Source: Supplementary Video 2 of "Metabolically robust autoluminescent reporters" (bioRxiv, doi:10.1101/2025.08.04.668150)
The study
The authors give plants the fungal bioluminescence pathway, so that they make their own luciferin and glow without added substrate. Light then depends on both luciferase expression and metabolism. They co-express two luciferases that use the same luciferin but emit different colours, and image the ratio of the two.

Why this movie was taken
It follows a transgenic Arabidopsis thaliana plant carrying the ratiometric salicylic acid reporter, labelled "No treatment". The green luciferase (nnLuz_v5, Luz533) is driven by the salicylic-acid-sensitive promoter pWRKY70; the red reference luciferase (Luz593) by the constitutive promoter pMinSyn108. Three panels show the same view: left, green luminescence (scale 0-10000); middle, red luminescence (100-900); right, green-to-red ratio in false colour (0-15, blue low, red high). The printed clock (hrs : min) runs from 00:00 to 53:15; 214 frames imply about 15 min per frame. No scale bar is visible, and plant age and lighting are not stated for this movie.

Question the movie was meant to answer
In an untreated plant, how do green light, red light and their ratio behave over time and across the plant?

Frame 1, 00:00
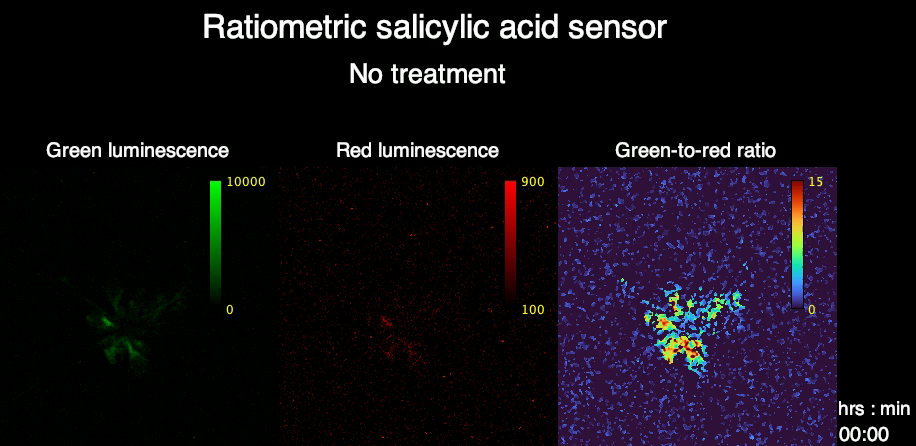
This Arabidopsis rosette makes its own light. In the fungal pathway, caffeic acid, an intermediate of the plant's own phenylpropanoid metabolism, is converted to hispidin and then to the luciferin 3-hydroxyhispidin, which luciferase oxidises with oxygen. Glow therefore depends on carbon and cofactor supply as well as luciferase abundance. Here two luciferases draw on the same luciferin: Luz533 from pWRKY70, and Luz593 from constitutive pMinSyn108. WRKY70 is a defence transcription factor induced by salicylic acid through NPR1, which targets the WRKY70 gene (PMC11540436). Dividing Luz533 by Luz593 light should cancel shared swings in luciferin, leaving mainly relative promoter activity. With no treatment, the movie tests how steady that baseline is.

At the start, the plant glows weakly. Luz533 light is far below the top of its scale but outlines several leaves, strongest in patches near the rosette centre and in the leaves on one side, so pWRKY70 is already active without added hormone. Luz593 barely exceeds background. The ratio runs from about 4 in the faintest tissue to 10 or 11 in the brightest, with single spots near 15. Because the ratio rises steadily with local brightness, most of the difference between leaves is what residual background in a weak Luz593 signal would produce, and the fine patchiness is probably counting noise. Neither is evidence of differing salicylic acid tone.

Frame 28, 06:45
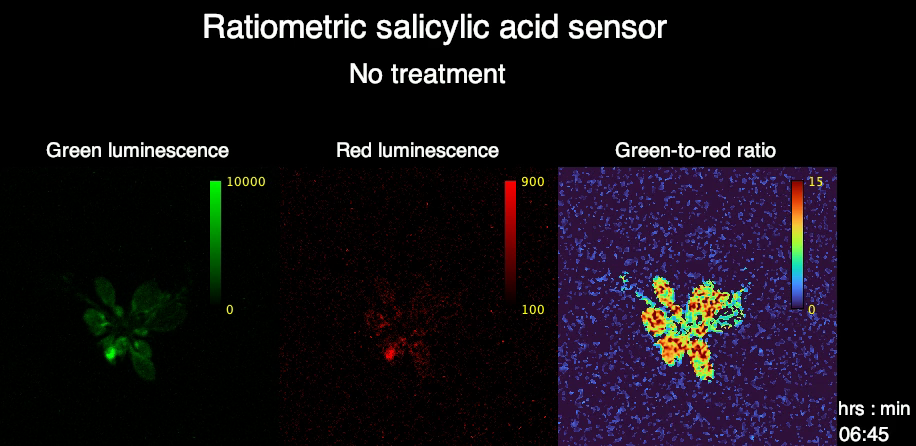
The rosette makes more light through both luciferases, which points first to a shared input, most likely more luciferin or the cofactors that feed its synthesis. Whole-plant Luz533 light rises by about a third in the first hour, reaches three times its starting level by 03:30, and then holds nearly level from about 04:30 to 06:45, apart from a brief dip of about a tenth at 06:00. One leaf near the rosette centre develops a hot spot in Luz533 and Luz593 together, yet its ratio, about 10 to 11, does not stand out from equally bright tissue. That is what local metabolic supply would do, and the ratio cancels it. Local stress or damage could be the cause, but none is visible.

The ratio map changes, but only as fast as the tissue brightens. More blade tissue reads about 9 to 12, while the rosette centre and one large, dim side leaf stay nearer 4 to 8. Tissue of a given brightness has the same ratio now as in the first hour, so the apparent climb comes from dim Luz593 lifting clear of background. Rising pWRKY70 activity is not needed to explain it.

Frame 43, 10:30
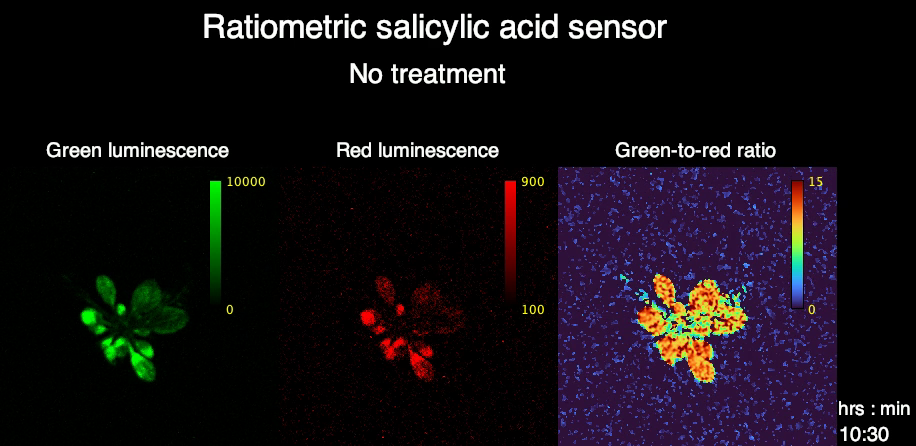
Leaf after leaf is raising its luciferin-limited output, and both luciferases rise together. Until about 08:30 most small blades hold steady or dim slightly, while the two large leaves and the hot-spot leaf make a small upward jump within one 15-minute step at 07:15, by roughly 20, 10 and 8%, and keep the gain. By 09:15 neighbouring leaves, a blade on the same side and a small leaf near the centre flare in Luz533 and Luz593, and by 10:30 much of their blade area glows. The larger leaves opposite stay much dimmer, although they too have doubled or tripled since 06:45. Matching rises from two unrelated promoters favour increased phenylpropanoid flux or cofactor supply. The leaf differences probably reflect age or metabolic state; a daily rhythm or a stress signal passing between leaves is possible, but nothing here identifies either.

The ratio changes far less than the light: bright blades settle near 11 and become less patchy as photon counts rise. The side leaf I noted at 4 to 8 now reads about 8 to 12, as its brightness alone predicts, so its low value came from dim signal against background. The centre remains low and dim. There is no sign of a salicylic acid response.

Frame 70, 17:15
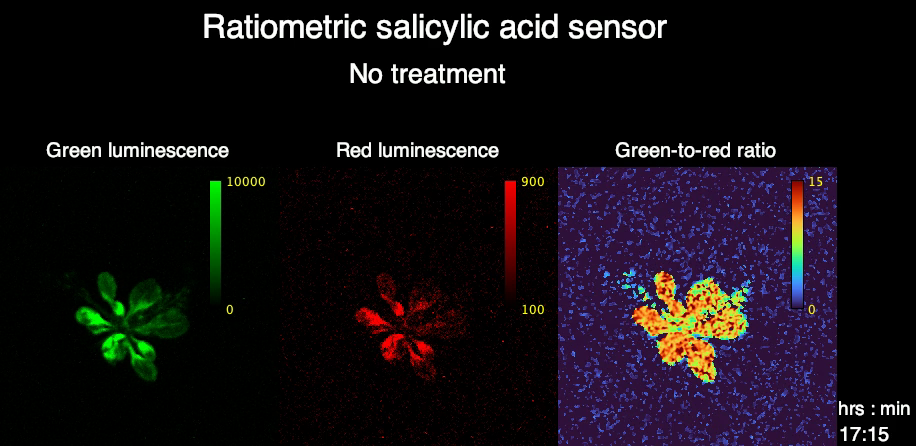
The rosette moves its luciferin-limited glow from leaf to leaf, then abruptly from blades toward leaf bases. By 11:30 the remaining small leaf and one large opposite leaf brighten in both luciferases; by 12:45 the second large leaf follows from its tip, and it peaks only near 14:00. So the large leaves mostly lagged. From about 14:00 to 16:00 all blades dim together and become more even.

A sharp break follows. Between 16:00 and 16:30 the upper small leaf, the large leaves and the outer lower blade lose about a third to a half of their light in both luciferases, while the rosette centre and the lower inner leaves brighten by about a fifth. By 17:15 this second rise fills petioles and the inner parts of several smaller leaves. Opposite changes starting at the same moment in many leaves fit a whole-plant cue, perhaps a change in light or temperature, better than a signal travelling from leaf to leaf, though neither is recorded. The cue probably shifts luciferin or cofactor supply differently in blades and bases; leaf bases are generally younger tissue in Arabidopsis, which might contribute.

The ratio stays near 11 in bright tissue through the break. The centre reads higher as it brightens, as expected if dim signal caused its low value. pWRKY70 shows no clear response.

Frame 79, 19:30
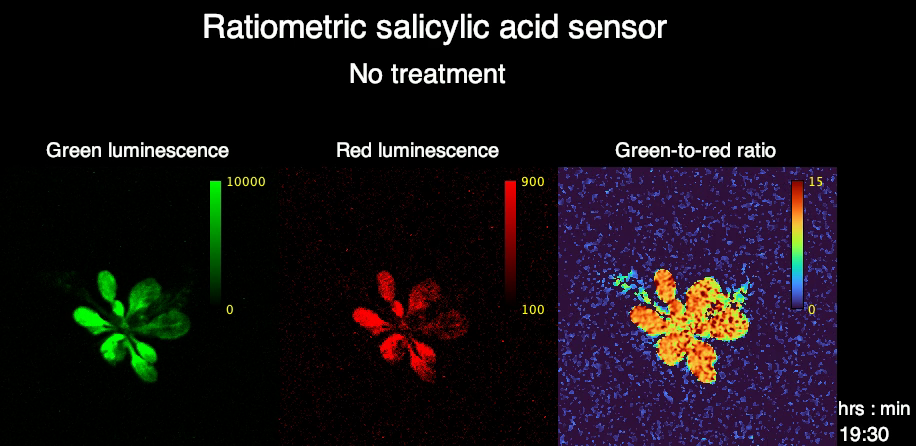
The rosette's second rise spreads from leaf bases outward into the blades, so the glow no longer belongs mainly to petioles and young basal tissue. Between 17:15 and about 18:30 the smaller leaves fill toward their tips. The small leaf that lagged brightens across its blade by 18:45, and by 19:30 the large opposite leaves are recovering too, though still dimmer. Both luciferases follow this sequence, so luciferin or cofactor supply is still the likeliest driver.

Small leaves again lead large ones, roughly as in the first rise, which suggests a repeatable difference in how leaves are supplied or respond. The rises are only about 8 to 9 hours apart, which a simple daily rhythm would not readily explain.

The ratio holds near 10 to 13 and evens out in the brightest blades, while the large leaves stay patchy. Very faint outlying tissue reads about 4 to 7, probably from weak signal against background rather than lower pWRKY70 activity. Again there is no clear salicylic acid response.

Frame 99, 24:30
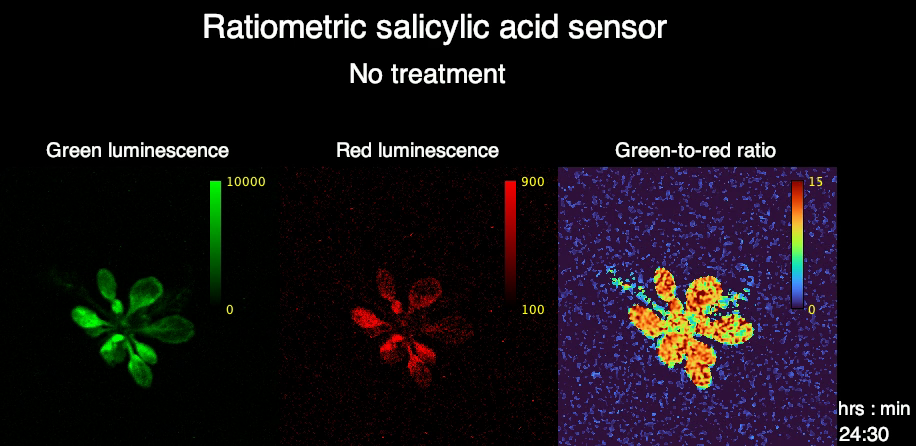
The rosette's second rise peaks and then decays, probably because luciferin or cofactor supply falls again. The large leaves complete their late recovery at about 20:15, then both luciferases dim gradually across the plant through 24:30. Decay is uneven: the side leaf that flared early, the small central leaf and several leaf bases keep most of their glow, while the large blades fade inside and leave a brighter Luz533 rim. Supply may last longer at the margins, although edge curvature or overlapping tissue could add to the rim.

The blades also reach slightly outward and the two large leaves separate more clearly, consistent with growth or leaf lowering, which a top view cannot separate.

The ratio stays near 10 to 13 in most blades despite the dimming, so the shared input still explains most of the change. It becomes patchier as Luz593 nears background. The large leaves now differ slightly, one reading higher than the other, but at this signal level that is not evidence of changed pWRKY70 activity.

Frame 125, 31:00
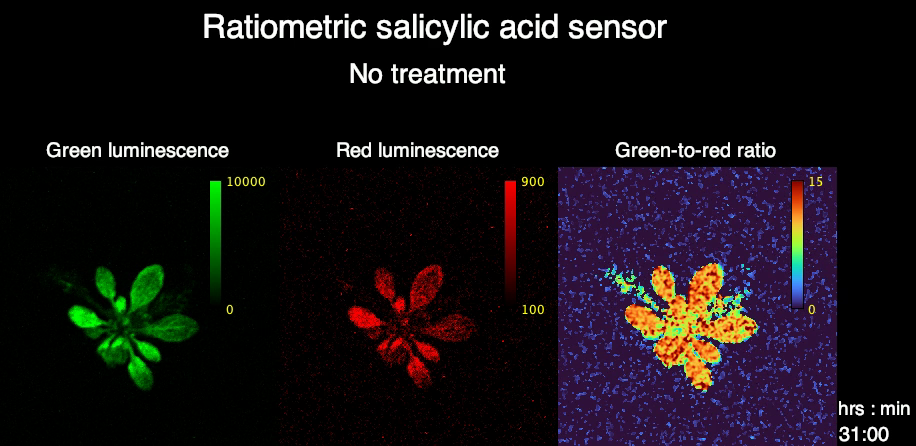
The rosette's luciferin-limited glow stops falling and begins a third rise, which starts slowly and then jumps. Both luciferases are lowest near 25:15 and change little through about 28:45; by 30:45 whole-plant Luz533 light has recovered by about a fifth, with smaller leaves leading. Then, within one 15-minute step to 31:00, the plant brightens by another 15%. This jump is largest in the two large leaves, about a quarter each, and smallest in the early side leaf and the centre, so it is not a simple continuation of the slow rise. It comes almost a day after the smaller 07:15 jump, which also favoured the large leaves. That timing suggests a daily external cue, such as a light or temperature change, acting on precursor or cofactor supply; the cue itself is not visible.

The leaves also move. One large blade changes from rounded to clearly elongated, starting at 25:00, and its tip reaches about an eighth farther out within two hours; smaller leaves spread apart by 30:00. Such rapid lengthening favours a blade unfolding or tilting flatter over growth; Arabidopsis blades and petioles are known to move daily (PMC11213255). As it opens, its rim weakens from about twice to 1.4 times the interior, so folding probably made part of the rim, but not all.

The ratio holds near 11 in bright blades, even across the jump. pWRKY70 shows no sustained response.

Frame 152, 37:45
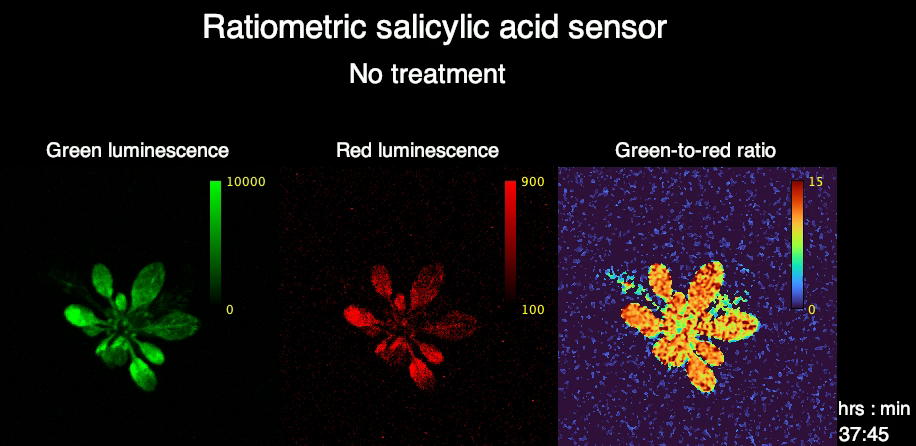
The rosette cannot hold the burst at 31:00: its luciferin-limited light falls back in every leaf within about an hour, then rebuilds slowly. Whole-plant Luz533 light drops by about a quarter between 31:00 and 32:15, below its level just before the jump, and Luz593 drops with it. The early side leaf dims too, by about a fifth, although it remains the brightest. So the third peak was plant-wide but brief, as if a short pulse of precursor or cofactor supply was quickly used up.

From about 32:30 both luciferases climb again, by nearly 30% in Luz533 by 37:45. Recovery differs between leaves: the upper small leaf and the lower pair gain about 75 to 115%, the early side leaf and the large leaves much less. Small leaves may regain phenylpropanoid flux or precursor faster, but leaf age and local stress are not separated here.

As the large blades dim, one shows a clear rim again, about 1.5 times its interior at 33:30 in Luz533 and visible in Luz593 as well, and it has mostly filled in by 37:45. Its blade is now open, so folding no longer readily explains the rim; margins may hold supply longer when the interior runs low.

Several leaf tips creep outward, consistent with growth or further flattening. The ratio stays near 11 in bright tissue, giving no evidence of a pWRKY70 response.

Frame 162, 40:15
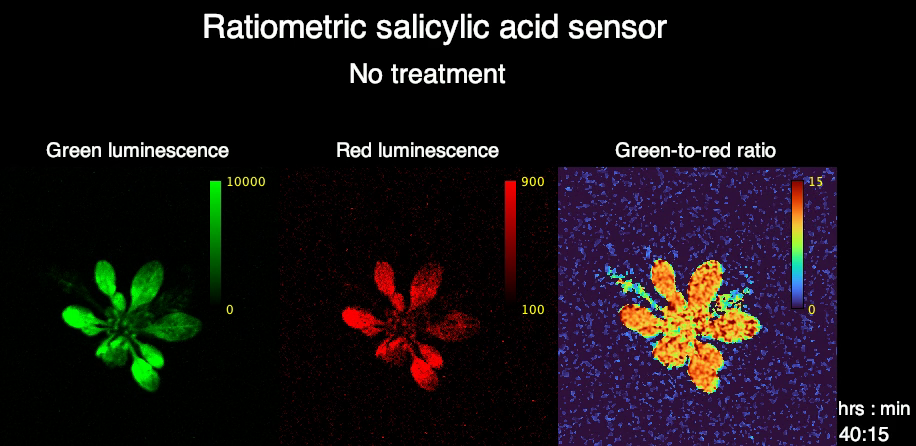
The rosette brightens slowly for two hours, by about a tenth, and then its luciferin-limited output jumps across the whole plant at once. Within the single 15-minute step from 39:45 to 40:00 Luz533 light rises by 19% and Luz593 by a similar or slightly larger fraction. By 40:15 every leaf is up: about 40% in the upper small leaf, 35% in one of the lower pair, and 20 to 25% in most others, including both large leaves. Smaller leaves gain somewhat more, but no leaf visibly starts first.

This jump comes about 24 hours after the sharp break at 16:00 to 16:15, although most blades dimmed then and brighten now. Two abrupt changes a day apart fit a programmed light or temperature change better than a clock acting alone, because a clock would more readily produce a gradual swing. What the cue does to precursor or cofactor supply would then depend on the plant's state. Lighting is unknown, so this remains a guess.

In the same step the lower two blades close the gap between them, and it stays closed. Growth would be slower, so the petioles or blades must have moved, probably in answer to the same cue.

The ratio stays near 11 in bright tissue across the jump, so pWRKY70 does not respond to it relative to the reference promoter.

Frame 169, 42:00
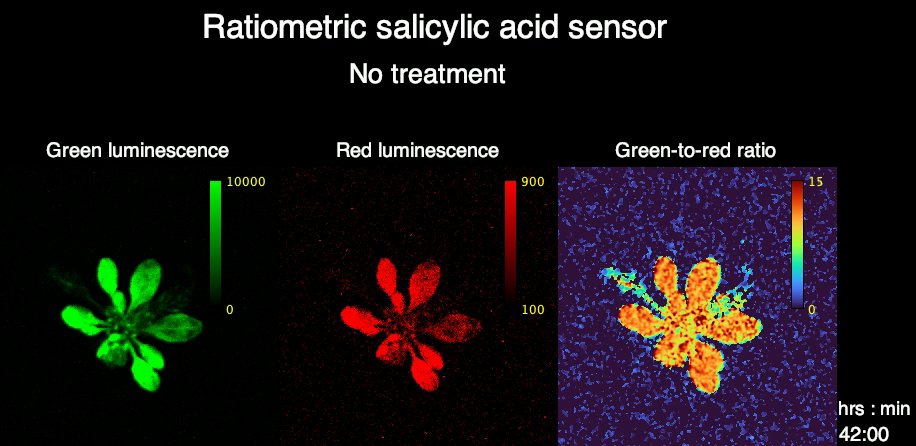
The rosette keeps raising its luciferin supply, now gradually, after the jump at 40:00. From 40:15 to 42:00 Luz533 and Luz593 climb together, with whole-plant Luz533 light up by more than a fifth. The largest proportional gains are now in tissue that was dimmer: the centre gains about 40%, and the two large leaves and the outer lower blade about 30%. The early side leaf and the inner lower blade add only about an eighth, partly because their brightest areas are at the top of the display range, so their true gain is understated.

All leaves approach their maximum at nearly the same time. In the second rise the small leaves peaked about an hour before the large ones; here any such order is lost in the common jump and in clipped signal. A daily pattern in precursor or cofactor supply remains likely from the matching times of onset, while a clock and an external light or temperature cycle remain inseparable.

The ratio stays near 11 as light increases and becomes more even in the upper large leaf. So pWRKY70 activity appears steady relative to the reference promoter, with no sign of a salicylic acid response.

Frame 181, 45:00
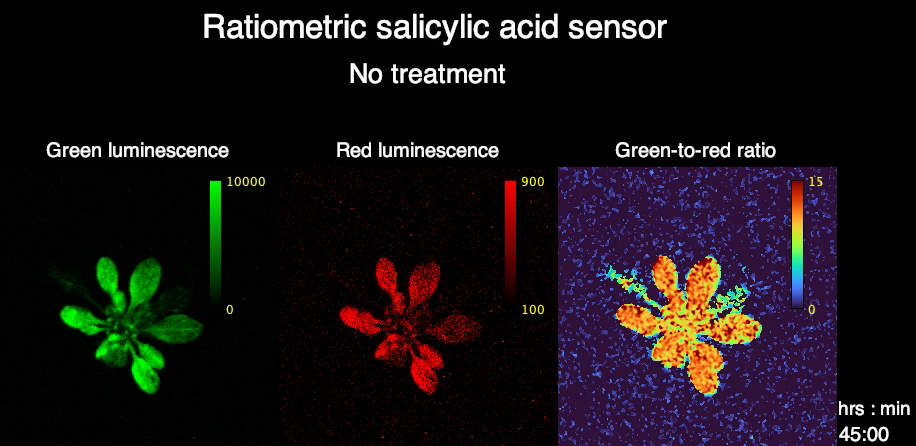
The rosette's luciferin supply has peaked and is falling again. Both luciferases stay close to their maximum until about 43:00, then dim gradually across the plant, with Luz533 light down by nearly a fifth by 45:00. The large leaves lose about a quarter and the lower pair and centre a little less, so the leaves follow one another closely. The dimmer large leaf fades fairly evenly across its blade, with its midrib staying bright, and shows no bright margin like the one in the decay after the second rise. That earlier decay turned at about 20:15 and this one at 42:15, so climb and fall now recur 22 to 24 hours apart. That strengthens a daily pattern in precursor or cofactor supply, perhaps through carbon status or phenylpropanoid flux, though neither is measured here.

The ratio stays near 11 in the blades and only grows grainier as Luz593 weakens. A fall in pWRKY70 activity alone would have lowered Luz533 and the ratio while sparing Luz593. Matched loss of both luciferase proteins could also preserve the ratio, but under two unrelated promoters a shared shortage is the simpler explanation.

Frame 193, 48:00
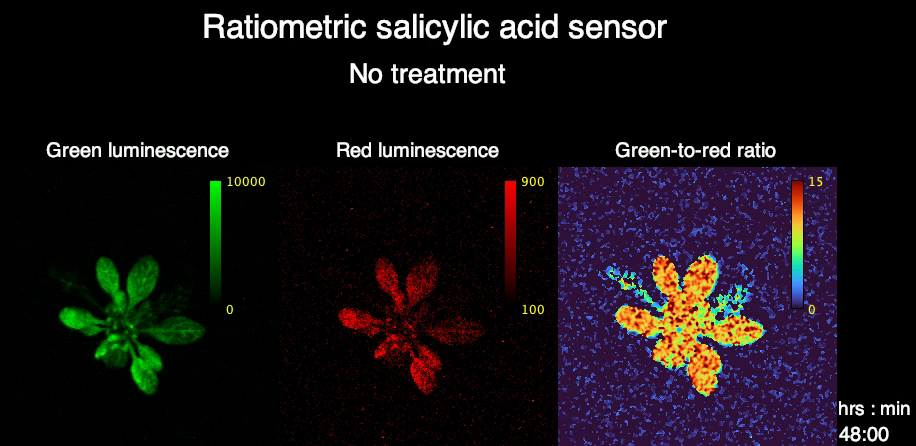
The rosette's luciferin supply keeps draining slowly, with no sudden step or leaf-to-leaf wave. Luz533 and Luz593 fade together, and Luz533 light falls by a further quarter. The early side leaf, the lower pair and the upper leaves lose about a quarter to a third, the dimmer large leaf about a fifth, and the centre least, about an eighth. Leaves that were brightest do not escape the decline. This long fall matches the phase about a day earlier, as expected if precursor or cofactor supply follows a daily pattern.

As its interior dims, the dimmer large leaf keeps light along its midrib and now along side veins, about 1.7 times the neighbouring blade in Luz533. Luz593 shows the midrib too, and the ratio is the same on and off the veins. So the pattern is shared by both promoters, which favours vein-associated supply, perhaps sugar delivery or vascular phenylpropanoid metabolism, or simply thicker tissue, over pWRKY70 activity confined to veins. This leaf's tip also creeps outward, through growth or flattening.

The ratio still centres near 11. Its shifting speckles, including low spots at the rosette centre, fit weak Luz593 counts and not a change in pWRKY70 activity.

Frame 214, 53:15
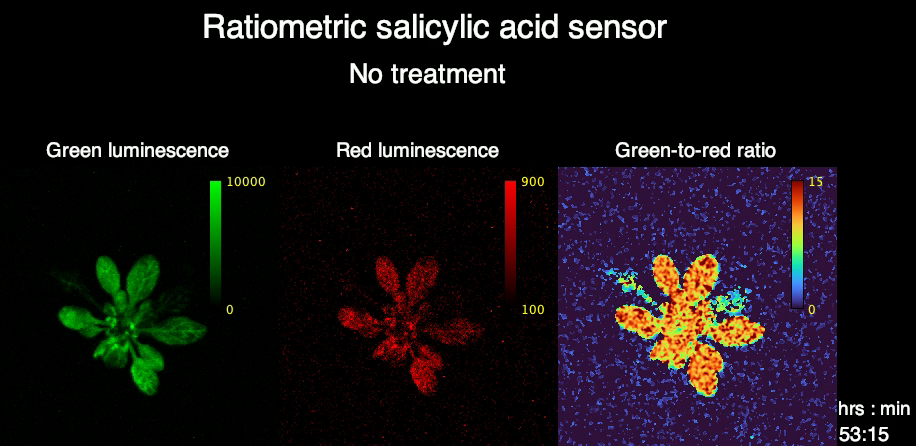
The rosette's long decline ends and a slow recovery begins, first in its youngest tissue. Blades keep fading until about 49:00 to 51:00, while the young central leaves and petioles already gain light from about 48:00; by the end the centre is up by about a quarter in both luciferases. From a whole-plant minimum near 50:15, Luz533 light then rises by almost a tenth. The upper small leaf and the large leaves regain about 10 to 20%, the lower blades less, and the early side leaf stays flat. Supply probably favours growing basal tissue first, perhaps through sugar import or higher phenylpropanoid flux, although overlapping small leaves also stack more glowing tissue into one view.

The dimmer large leaf now shows a clear branching vein pattern, also present in an upper blade. In other plants with a pWRKY70 reporter the leaf vasculature glows more than it does in constitutive controls (PMC13376918). Here Luz593 is raised over the veins just as much and the ratio is unchanged, so vein supply or tissue thickness is the better explanation.

The ratio stays near 11 in bright tissue, and the low spots at the centre fill in as it brightens. Faint outlying leaves still read about 4 to 7, as equally dim tissue does anywhere in this plant. So over two days both luciferases swing widely while their ratio holds, with no sustained pWRKY70 response. The slow recovery repeats the one that began near 25:15, about 25 hours earlier, but each phase of the daily pattern still rests on one repeat.

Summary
This Arabidopsis rosette makes its own luciferin from caffeic acid, and two luciferases share it: Luz533 from the salicylic-acid-sensitive pWRKY70 and Luz593 from constitutive pMinSyn108. Light therefore reports luciferase abundance and metabolic supply together, while the ratio mainly reports relative promoter activity.

The plant begins dim, triples its light by 03:30 and then holds level. A first rise passes from small leaves to large ones (09:15 to 12:45). At 16:00 to 16:30 most blades suddenly dim while the centre and some leaf bases brighten, starting a second rise that peaks around 20:15 and decays to about 25:15. A slow recovery ends in a plant-wide jump at 31:00 that is lost again within about an hour. Light rebuilds until a second plant-wide jump at 40:00, peaks near 42:15, fades to about 50:15 and then begins to recover. Small leaves lead large ones in the first two rises, but the jump at 40:00 starts everywhere at once. Both luciferases follow these swings, so changing precursor or cofactor supply is the likeliest cause, though the movie does not measure it. Blades also spread, one unfolds from 25:00, and two close the gap between them during the jump at 40:00.

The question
Largely answered for well-lit tissue. In this untreated plant, Luz533 and Luz593 light fluctuate widely and together, both over time and between leaves: whole-plant Luz533 light varies about twentyfold, while the median ratio in bright tissue stays near 11 from start to end. Compare 17:15, 31:00, 42:00 and 53:15. The sudden changes at 16:15, 31:00 and 40:00 also leave it almost unchanged. The plant therefore shows no sustained pWRKY70 response relative to the reference promoter.

The low, patchy ratio at 00:00, and readings of about 4 to 7 in faint outlying leaves, follow the same relation between ratio and brightness as dim tissue at every other time. They are therefore best explained by weak Luz593 against background, and promoter activity in that dim tissue cannot be judged. The brightest areas are clipped in the two luminescence panels, so peak light is understated. One plant, read from display colours, cannot exclude small salicylic acid changes, and this movie alone cannot show that the sensor responds to salicylic acid.

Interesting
1. Sudden changes about a day apart. Small and large jumps at 07:15 and 31:00 both favour the large leaves, and sharp breaks at 16:00 to 16:15 and 40:00 are also about 24 hours apart. Each happens within one or two 15-minute steps, which suggests a light or temperature schedule acting on supply, perhaps with a clock setting the response. Confidence is moderate for the timing and low for the cause, with one repeat of each and unknown lighting; the breaks at 16:00 and 40:00 even go in opposite directions in most blades. Test: log light and temperature, then record for five days in constant conditions and under a shifted schedule, using clock mutants and caffeic acid or luciferin feeding.

2. Small leaves lead large ones in two rises. Leaf age or source-sink status may set precursor supply. The order is clear in the first two rises, but not in the jump at 40:00. In other autoluminescent plants younger leaves were dimmer than older ones, possibly through caffeic acid availability (PMC7164954), so age effects may depend on species or conditions. Test: track numbered leaves in many plants, measure caffeic acid and hispidin by leaf, and shade or remove source leaves.

3. Veins and, at times, margins keep more light. One large leaf has a rim about twice as bright as its interior at 24:30 and about 1.5 times at 33:30; late in the movie another shows bright midrib and branching veins without a bright margin. Both luciferases share these patterns and the ratio is the same on and off veins, so a vein-specific pWRKY70 response is unlikely. Supply, thickness and leaf folding remain possible. Test: image flattened leaves at higher resolution, feed luciferin, and compare luciferase protein in veins and interveinal tissue.

